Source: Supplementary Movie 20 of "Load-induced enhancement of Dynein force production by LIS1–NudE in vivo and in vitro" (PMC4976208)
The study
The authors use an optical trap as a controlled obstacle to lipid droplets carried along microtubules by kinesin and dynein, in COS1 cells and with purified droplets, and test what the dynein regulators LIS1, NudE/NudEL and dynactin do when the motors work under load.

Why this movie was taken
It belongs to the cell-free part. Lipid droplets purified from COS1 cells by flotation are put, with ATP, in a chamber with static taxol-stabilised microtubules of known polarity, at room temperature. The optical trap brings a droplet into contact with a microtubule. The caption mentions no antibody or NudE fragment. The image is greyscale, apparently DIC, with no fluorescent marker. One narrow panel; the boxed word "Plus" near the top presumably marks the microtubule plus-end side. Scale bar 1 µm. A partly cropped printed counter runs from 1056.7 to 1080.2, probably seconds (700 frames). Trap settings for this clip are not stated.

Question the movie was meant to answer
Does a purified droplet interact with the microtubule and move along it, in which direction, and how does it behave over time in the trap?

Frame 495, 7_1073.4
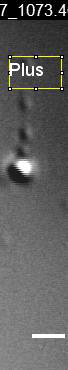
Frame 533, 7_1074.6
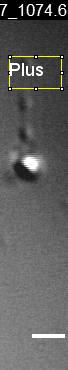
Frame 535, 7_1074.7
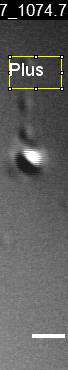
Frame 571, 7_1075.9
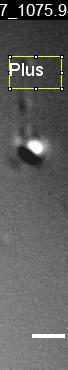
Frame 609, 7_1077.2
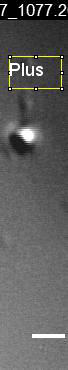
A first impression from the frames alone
The droplet pauses near contact distance from each of the three particles in turn, then gets past the first two. Seen: the halts at about 1.4 µm, about 2.0–2.1 µm and about 2.7–2.9 µm from rest each lie roughly 0.35–0.6 µm short of a successive particle, about a droplet radius. The first two particles reappear in place afterwards. Inference: particles on or beside the microtubule act as roadblocks to the cargo body or its motors, and a flexible multi-motor linkage lets the droplet get round them without dislodging them. Three out of three is suggestive, but the particles are closely spaced, so chance matches are possible.

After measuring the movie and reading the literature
Droplet stalls and sidesteps among polarity-marker beads
In one movie, a motor-driven fat droplet runs smoothly along bare microtubule and then goes in stops and sideways jumps past two beads that very probably mark the microtubule's minus end, but its stops do not line up one-for-one with the beads and whether the beads cause them is untested.

Two limits come first. The link between individual halts and individual beads failed its statistical tests, and height was not recorded, so contact itself is inferred. The evidence is one droplet in one movie.

That droplet reaches 0.46 µm/s over bare microtubule, then advances stepwise at about 0.28 µm/s among the particles. None of 29 short windows is slow before them; 45% of 85 overlapping windows are slow among them. The halts at 1.4, 2.1 and 2.7 µm are there, plus a missed one at 1.69 µm and a short one near 2.9 µm. After correcting for the DIC offset, two of five halts are clearly contact-like, 0.54 µm short of particle 1 and 0.45 µm short of particle 3. One is 0.25-0.36 µm from particle 2, one lies beside particle 1, and the longest is past particle 2 and 0.65 µm short of particle 3. Shifted particle patterns fit as well about a quarter of the time.

The stronger sign of an obstacle is sideways motion: at most 0.07 µm before the particles, but up to 0.37 µm among them, held above 0.25 µm for as long as 1.55 s. The droplet ends beyond two particles still in place.

The particles are very probably the paper's polarity markers: 150 nm streptavidin beads on biotinylated seeds at the minus end. Supplementary Fig. 4f shows this very clip as an escape toward the minus end, with the plus sign at the far end. So the run is probably dynein-driven, and the movie's 'Plus' box conflicts with the figure. Firmly bound beads would not be expected to move, so their staying put says nothing about the motor linkage.

Other movies give mixed support. In Movie 19 a droplet slows from 0.54 to about 0.25 µm/s at the beads, but detaches, and its sideways displacement is no larger than before the beads (0.11 against 0.10 µm). So slowing is seen in 2 of 2 bead encounters, passage and detour in 1 of 2. In Movie 18, on visibly bare track, no sustained large sideways motion appears, but 17% of windows are slow, all late in the run. Ordinary pausing, or an effect of the seed or a nearby end, remains possible.

Pausing and off-axis passage around obstacles are already published for motor-coated beads (PMC6783262) and endolysosomes (PMC5482975). What is left as new is one native lipid droplet, uncontrolled. The practical message is modest: marker beads may hinder cargo near minus ends in this assay, and the movie's label deserves checking.

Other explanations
1. Ordinary pausing, partial detachment and rebinding unrelated to beads (0.25). For: shift test 23-26%; Movie 18 plateaus and 17% slow windows on bare track. Against: no slow window on the preceding bare track; sustained displacement above 0.25 µm occurs in Movie 20's zone but not in Movie 18.
2. The biotinylated seed, its junction with the extended microtubule, or a nearby end alters motor behaviour without body contact (0.15, may act with the beads). For: beads bind the seed portion; release occurs there in both bead-reaching runs. Against: a body-sized detour is less expected. Not separable here.
3. Residual trap pull (below 0.05). Against: halts begin 1.4 µm out, after the droplet has sped up, and are stepwise. Trap power unknown.
4. Tracking artefact from overlapping DIC contrast (below 0.05). Against: fields agree at the halts and the shift is visible by eye. It may bias gaps by about 0.1-0.15 µm.

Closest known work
Nearest: PMC6783262 (opened in passages; Ferro et al. 2019). Beads of 500 nm with many kinesins or dynein-dynactin-BicD2 pass quantum-dot obstacles, and most rotate around the microtubule at a PDMS wall, some after pausing over 1 s. Same: team-driven cargo, pause, off-axis bypass. Differs: purified motors, rigid cargo, defined obstacles, statistics. Left as new: only the native lipid droplet as cargo, n = 1.
PMC5482975 (opened in passages; Verdeny-Vilanova et al. 2017): endolysosomes in cells pause at steric obstacles and pass with off-axis 3D motion. Differs: in cells, other obstacles, 3D tracking.
PMC4976208 (source, opened): stills of the same clip, no obstacle reading.
PMC5461480 (not opened, abstract): myosin Va liposomes at actin intersections; other motor and track.
PMC6904222 (not opened, abstract): kinesin teams and roadblocks in gliding assays.

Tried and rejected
One halt per bead: not supported (halts B and D do not fit; shift and random tests not significant), with low power at n = 1.
Sideways shift in Movie 19 as a repeat of the detour: withdrawn, since relative to its own line it is 0.11 µm at the beads against 0.10 before them.
Flexible linkage as the reason beads are not dislodged: untestable.
Pauses only near beads: rejected, as Movie 18 slows late on bare track.
Simple brightness centroids: too noisy with interlacing.
Stage drift: excluded, P2 and P3 fixed within about 0.1 px while uncovered.
In-cell movies not opened: no defined track or marker beads described.

